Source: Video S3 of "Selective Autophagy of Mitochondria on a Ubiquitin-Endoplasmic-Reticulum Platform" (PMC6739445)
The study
The authors treat cultured mammalian cells with ivermectin, a drug they use to induce mitophagy (the selective autophagy of mitochondria), and use gene knockouts, inhibitors, live imaging, super-resolution and electron microscopy to ask how the autophagy machinery and mitochondria are coordinated.

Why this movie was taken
It follows an early autophagy protein in living cells. HEK293 cells treated with ivermectin are filmed by wide-field fluorescence in two clips, apparently shown one after the other. Clip (a): GFP-ATG13 (green; part of the ULK complex, which acts early in autophagy), CFP-LC3 (shown red; marks autophagosomal membranes) and mCherry-MITO (mitochondria; display colour not stated, probably blue), about 10 s per frame. Clip (b): GFP-ATG13 (green) and mCherry-MITO (apparently red), about 1 s per frame; no LC3. Red therefore probably means different things in the two clips. A clock is printed, apparently min:s; it reads 06:34 in the last frame. Scale bar 1 µm in the last frame.

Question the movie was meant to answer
Where and when do ATG13 and LC3 signals appear relative to mitochondria, and how do they change over time?

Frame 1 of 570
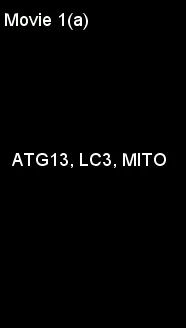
The system is the HEK293 cell's machinery for removing its own mitochondria. From other work, ATG13 is an adaptor subunit of the ULK complex, with the ULK1 kinase, FIP200 and ATG101. When autophagy is triggered, this complex gathers from the cytosol into puncta, usually beside the endoplasmic reticulum, where it helps recruit the lipid kinase VPS34 and membrane supplied by ATG9 vesicles. LC3 is then conjugated to phosphatidylethanolamine on the growing phagophore, which wraps its cargo, closes and goes on to the lysosome. In selective mitophagy, ubiquitin on damaged mitochondria and receptors that bind both ubiquitin and autophagy proteins can direct this assembly to the cargo.

Ivermectin supplies the trigger here, probably by impairing mitochondrial function and causing fragmentation. Clip (a) follows ATG13, LC3 and a mitochondrial marker together, so it can test whether ATG13 assembles on or beside a mitochondrion, whether LC3 follows at the same site, and whether ATG13 leaves while LC3 persists. Wide-field overlap alone cannot prove engulfment.

No cell is visible yet: the opening card only names the three markers, so the state of the mitochondria and any ATG13 or LC3 assembly remain unknown.

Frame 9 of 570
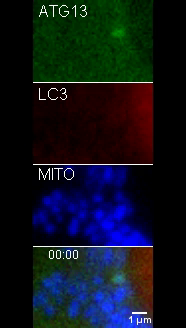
The cell has already begun assembling autophagy machinery at one site among its mitochondria: when the clock starts at 00:00, a single ATG13 punctum, just under 1 µm across, stands out from the diffuse cytosolic pool. It overlaps a dim mitochondrial fragment beside brighter neighbours, so the ULK complex is probably gathering on or against that fragment, perhaps through ubiquitin and its receptors. Wide-field blur leaves open whether it sits on the mitochondrion or on adjacent ER.

LC3 has no matching punctum, which fits a stage before much lipidated LC3 has built up on a phagophore, though a weak early signal could be missed. The diffuse LC3 alongside, where mitochondria are absent, is probably the nucleus, since LC3 is known to be abundant there.

The mitochondria are separate round or short bodies, mostly about half a micrometre wide, consistent with ivermectin-induced fragmentation, but there is no untreated view for comparison. Most carry no ATG13 focus, so assembly is local.

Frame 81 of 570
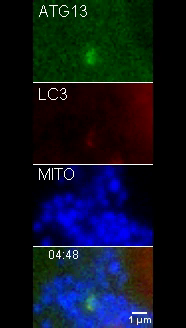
The cell has moved from ULK assembly to LC3 recruitment at the same site. The ATG13 focus shifts about 1.7 µm between 00:48 and 01:36, but it can be followed step by step with no rival focus, so it is very probably one assembly. It elongates by about 01:44 and is a curved band about 1 µm long by 02:24, brightest between 03:12 and 03:44, suggesting that the complex now lines a curved surface, either the mitochondrion or the phagophore forming against it.

A faint LC3 arc emerges on the same curve by about 01:44–02:08, then strengthens steadily and is clear by 03:28. LC3 therefore follows visible ATG13 by roughly two minutes, though ATG13 may have arrived before filming began. This order fits ULK activity promoting VPS34 signalling and then LC3 lipidation on new membrane.

By 04:48 the ATG13 peak is lower and broader, yet the total signal at the site has fallen little. The complex is mostly spreading over the structure, or the structure is turning, rather than leaving it. The site lies among mitochondrial fragments, but engulfment is not resolved.

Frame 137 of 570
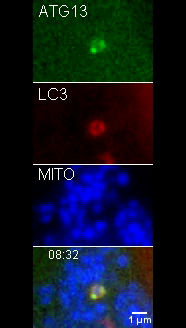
The cell is extending an LC3-bearing phagophore around what is probably one mitochondrial fragment, while the ULK complex leaves and then returns in a strong burst. The LC3 arc deepens into a C by 05:28 and curls into a ring about 1 µm across by 06:40. Gaps reappear on one side at 07:12, 07:28 and 08:00, suggesting that the membrane was still open or had tilted. By 08:32 LC3 is about 2.5 times brighter than at 05:28 and looks continuous, consistent with continued lipidation, but wide-field imaging cannot show whether the membrane has sealed.

As neighbouring mitochondria move apart, a dim body about half a micrometre wide becomes distinct at the ring's centre from about 08:00–08:32. This is the best evidence so far for mitochondrial cargo, although a fragment above or below could overlap it.

ATG13 follows the same outline but not steadily. It dips briefly near 06:16, recovers by 06:24, then fades to a trace by 07:28. Between 08:08 and 08:24 it returns as two or three bright patches, stronger in total than at any earlier time. LC3 barely changes during this burst, so a new round of ULK recruitment is more likely than motion through focus. The patches may be sites of active assembly or ER contact.

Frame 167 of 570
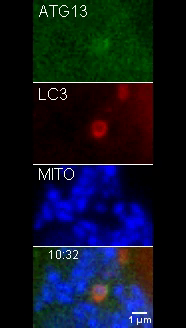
The ULK complex is leaving the structure while the LC3-bearing membrane stays, the handover expected as a phagophore nears completion. ATG13 falls from its bright patches at 08:32 to little more than background by 09:04, so the latest burst disperses in about 40 seconds. A small patch returns around 09:12–09:20 and a weak rim at 09:36, and by 10:32 only a faint trace remains on one side. LC3 meanwhile brightens slightly, levels off and holds a sharp ring about 1 µm across, so loss of focus is now a poor explanation, and the diffuse ATG13 pool persists, which argues against bleaching alone. The complex probably disassembles once its signalling is no longer needed, though ATG13 has recovered before and closure is still unproven.

The small mitochondrial body remains inside the ring at 10:32, even as neighbouring mitochondria rearrange. That persistence strengthens the case that it is enclosed cargo rather than a chance overlap.

Blurred LC3 bodies without obvious ATG13 also pass nearby. They may be older autophagosomes, but their origin is not seen.

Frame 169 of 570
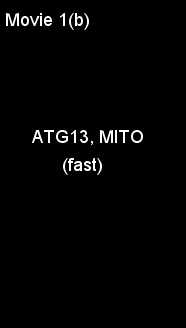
No further biology is visible, because clip (a) ends at 10:32 and the title card for the faster clip (b) follows. The first site ends with an LC3-bearing ring around a probable mitochondrial fragment and only a trace of ATG13. Complete ULK release, membrane sealing and lysosomal fusion all remain unseen, so this cell shows the order of assembly but not the destruction of the mitochondrion.

Clip (b) follows only ATG13 and mitochondria. Sampling at about one frame per second should show whether the ULK complex builds steadily, moves over the mitochondrial surface, or repeatedly assembles and disperses. This matters because ATG13 faded and recovered in clip (a), where slower sampling could not separate real turnover from rotation or focus changes. Without LC3, phagophore stage can only be guessed from ATG13's shape, and nothing yet indicates that the same cell or site is being followed.

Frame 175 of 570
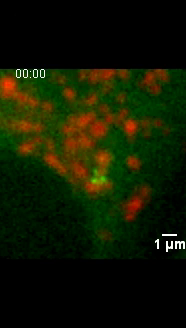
In this second clip the ULK complex has already assembled at one site, so its first recruitment is missed. At 00:00, ATG13 forms two or three joined patches spanning about 1 µm, with a short arm to one side, wedged between a round mitochondrial fragment and an elongated one. This uneven, bent shape looks more like the curved ATG13 stage of clip (a) than its first compact punctum, so a phagophore may already be starting there, but without LC3 that is a guess. The complex may be lining one of the two mitochondria or sitting on ER between them; wide-field overlap cannot say which is the target.

The mitochondria are again mostly round or short bodies, roughly 0.7–1 µm across with blur, some clustered, consistent with ivermectin-induced fragmentation. Nearly all lack an ATG13 focus although ATG13 is diffuse in the cytosol around them, so here too the cell assembles the machinery locally rather than on every fragment.

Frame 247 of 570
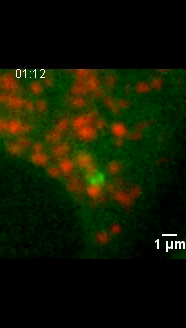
The ULK complex assembles around the round mitochondrion and then largely disperses within about a minute. ATG13 overlaps this fragment only weakly at first, strengthens on it by 00:24, forms a crescent by 00:36 on the side facing the neighbouring patches, and becomes a nearly complete, uneven ring about 1.4 µm across at about 00:50, still strongest on that side. At 01:00 it is weaker and less complete, and by 01:12 little remains. Because ATG13 follows the outline of the mitochondrial body, this fragment is now a good candidate for cargo.

The neighbouring ATG13 patches persist and gather into a compact, roughly 1 µm cluster against a second fragment, so the loss is local and not bleaching. The round mitochondrion also blurs at 01:12, so movement out of focus may contribute.

This rise and fall takes about as long as the last ATG13 burst in clip (a), which also came and went within about a minute, so the ULK complex may work in short rounds at both sites. ATG13 probably binds the cargo surface reversibly, perhaps through ubiquitin or nearby ER, but without LC3 it is unknown whether a phagophore formed there.

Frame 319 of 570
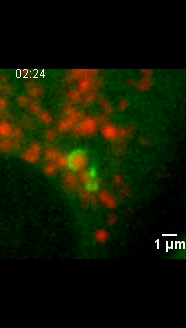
The ULK complex returns to the same round mitochondrion, so its loss about a minute earlier was not the end of assembly there. The fragment is sharp again at 01:24 and 01:48 yet carries little ATG13, so defocus alone does not explain that loss. A weak rim is visible by 02:00, strengthens by 02:12 and becomes a bright, uneven ring about 1.4 µm across at 02:24. The rim first shows toward the neighbouring patches, then shifts round, so the ring is strongest on the side facing away from them, opposite to the first round. In other ivermectin-treated cells, repeated ATG13 waves on one fragment have been proposed to start phagophore membrane on successive uncovered regions [PMC8143212]. The change of side fits that idea, although the fragment may have turned, and changing tilt of a partial cup could add to the fluctuation.

The neighbouring ATG13 cluster stays compact until 02:00, outlines a dim mitochondrial body at 02:12, then resolves into a bright punctum and a ring under 1 µm across. The complex may therefore be enclosing a second, smaller fragment, out of step with the first. Membrane growth remains untested without LC3.

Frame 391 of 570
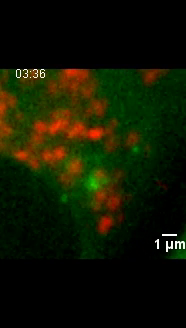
The ULK complex disperses from the round mitochondrion a second time, so ATG13 has now gone through two rounds of assembly and loss on one fragment, peaking about 100 seconds apart. The ring still brightens to a peak near 02:30, is a bright crescent at 02:36, a weak rim by 02:48 and nearly gone by 03:00. The mitochondrion is still sharp at 02:48, so much of this loss is probably real release, although later blurring makes its continued absence less certain. Repeated recruitment suggests that the fragment keeps its binding sites, perhaps ubiquitin or adjoining ER, while ULK complexes come and go.

The neighbouring ATG13 patches reach toward the crescent at 02:36, then spread into a haze at 03:00–03:12. That site may have moved partly out of focus, but the round mitochondrion stays fairly sharp then, so dispersal could contribute. A compact focus is back by 03:24 and brightens beside a dim mitochondrial body by 03:36; whether this is the earlier second fragment is unclear.

Two small ATG13 puncta also stand out elsewhere at 03:36. One has stayed at the edge of a dim mitochondrion since about 03:12, so it may be a new assembly site. The other, away from mitochondria, has appeared only in the last few seconds.

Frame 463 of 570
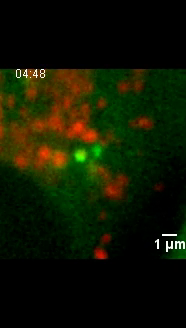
The ULK complex assembles on, and disperses from, the same round mitochondrion for a third time. A weak ATG13 rim is present by 03:48, a ring forms by 04:06–04:12, and between about 04:18 and 04:28 it nearly encircles the fragment at about 1.3 µm across; it fades slowly after 04:36 and is weak at 04:48. The mitochondrion is still distinct then, so real release is more likely than defocus. Peaks near 00:50, 02:30 and 04:20–04:28 suggest repeated recruitment to lasting binding sites, probably ubiquitin or adjoining ER. The second gap is slightly longer and this round lasts longer; other ivermectin-treated cells also show lengthening gaps between ATG13 waves [PMC8143212].

The neighbouring ATG13 blurs at 04:00, then by 04:12 condenses into a focus about 0.8 µm across with overlapping mitochondrial signal. It is already bright while the first ring is at its peak and stays bright at 04:48 as that ring disperses, so it may be enclosing a smaller fragment on its own schedule. Beside it, a separate punctum without mitochondrial signal appears by 04:00, brightens to 04:24 and persists at 04:48. It could be ULK assembly on ER or an ordinary autophagosome site.

Of the two small puncta seen at 03:36, one stays beside its mitochondrion until about 04:04–04:10, nearly a minute in all, which fits a brief assembly attempt. The other is lost by 04:00.

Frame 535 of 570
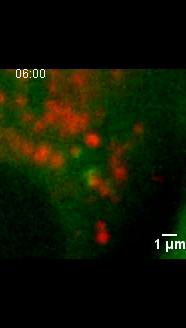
The ULK complex disperses from the second, smaller mitochondrial fragment and gathers against another mitochondrion about 1.5 µm away. The bright focus of 04:48 loosens from about 04:54, and by 05:12 a dim body about 0.7 µm across lies at the same place with little ATG13. This supports the idea that the focus was built around a small fragment. The punctum without mitochondrial signal beside it fades over the same seconds and is nearly gone by 05:00–05:08. A lopsided patch of ATG13 returns on one side of the dim body by about 05:32 and, apart from a dip near 05:48, is still there at 06:00, so this site too seems to undergo repeated assembly, this time without enclosing the fragment.

Diffuse ATG13 spreads toward the end of a short mitochondrial chain at 05:12–05:24, condenses there into a compact focus by about 05:30, and becomes a curved band about 1 µm long by 05:48 that is dimmer at 06:00. The complex is probably starting to line this mitochondrial tip, but whether it was newly recruited or carried over from the earlier site is unclear.

The first round mitochondrion shows no fourth ring by 06:00. That is only about 95 seconds after its last peak, so this cannot yet be called final ULK release.

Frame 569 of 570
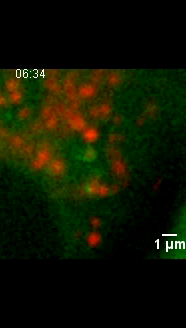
The ULK complex reassembles around the small second fragment as the clip ends, so this site also appears to undergo repeated rounds. ATG13 condenses into a focus just beside the dim body at 06:11, disperses into haze by 06:17, and forms a weak ring just under 1 µm across by 06:34, with a short arm extending away. The fragment's own mitochondrial signal drops by about half after 06:05, so part of this change may be movement out of focus. The adjacent focus may mark ER or membrane feeding the site, but neither is labelled.

At the mitochondrial tip, the ATG13 band contracts into a bright punctum by 06:23 and is only a small patch by 06:34. This assembly has not enclosed that mitochondrion.

The first round mitochondrion shows no fourth ring, about 130 seconds after its last peak and longer than either earlier gap. It is blurred for part of this time, most around 06:20, but its third rim was detectable through similar blur. Its ULK rounds may be finished, though gaps between rounds can lengthen and the record is too short to be sure. Without LC3 or a lysosomal marker, this clip shows repeated, local ULK assembly around mitochondria, not completed mitophagy.

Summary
In ivermectin-treated HEK293 cells, ULK complexes assemble locally on a few mitochondrial fragments while most stay free of ATG13. From other work, ULK helps start VPS34 signalling and LC3 lipidation on a growing phagophore.

In clip (a), an ATG13 punctum is present at 00:00 and a curved band by 02:24. A faint LC3 arc appears on the same curve by about 01:44–02:08, is clear by 03:28, C-shaped at 05:28, and looks like a continuous ring around a probable mitochondrial fragment at 08:32. ATG13 fades to a trace by 07:28, returns in its strongest burst at 08:16–08:24, falls again within a minute, and is nearly gone at 10:32 while LC3 remains.

In clip (b), ATG13 surrounds the same round mitochondrion three times, peaking near 00:50, 02:30 and 04:20–04:28 and largely dispersing between peaks. A smaller neighbouring fragment gains and loses ATG13 on its own schedule, with a weak ring again at 06:34. This suggests reversible ULK binding to longer-lasting sites, probably ubiquitin or nearby ER. Other ivermectin-treated cells also show repeated ATG13 waves on one mitochondrion, with lengthening gaps [PMC8143212]. Membrane closure and mitochondrial degradation were not seen.

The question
The movie answers partly. On where: ATG13 gathers on or beside individual fragments and comes to follow their outline; LC3 forms a ring at the same site, with a mitochondrial body inside (clip (a), 08:32, frame 137). On when: visible ATG13 precedes the first faint LC3 by a little under two minutes and clear LC3 by more than three, and LC3 outlasts most ATG13 (frames 81 and 167). This order comes from one site, already started when filming began. On change: ATG13 comes and goes in rounds in both clips, most clearly in clip (b) (frames 247–463), which has no LC3. Wide-field imaging leaves engulfment, closure and some focus-related fluctuations unresolved.

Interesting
1. On the round mitochondrion, the first ATG13 round is strongest on the side facing the neighbouring patches and the second on the opposite side. This fits the proposal that each wave starts membrane on a region not yet covered by LC3 [PMC8143212], but the fragment may simply have turned. Confidence is moderate for the change of side, low for the cause. Fast volumetric imaging with LC3 and a landmark on the fragment would test it.

2. Neighbouring sites are out of step: the second cluster persists from 01:00 to 02:00 while the first mitochondrion is bare. In the third round, however, both are bright together at 04:20–04:28. This suggests local control and gives little support to competition for limited ULK. Confidence is moderate for asynchrony. Imaging many sites, with ULK levels varied, would test it.

3. ATG13 is patchy at 08:16–08:32 while LC3 looks nearly continuous. The patches could be ER contacts or membrane-supply sites feeding one phagophore. The pattern is clear here, but its cause is a guess. Live super-resolution imaging of ATG13 with ER, ATG9 and WIPI2 markers would test it.

4. The enclosed fragment in clip (a) and the second target in clip (b) are small and dim in the mitochondrial marker. They could be damaged fission products, though dimness may reflect size or focus, and the first target in clip (b) is brighter. Confidence is low. Tracking membrane potential, ubiquitin and DRP1 before ATG13 arrives, with and without DRP1, would test it.

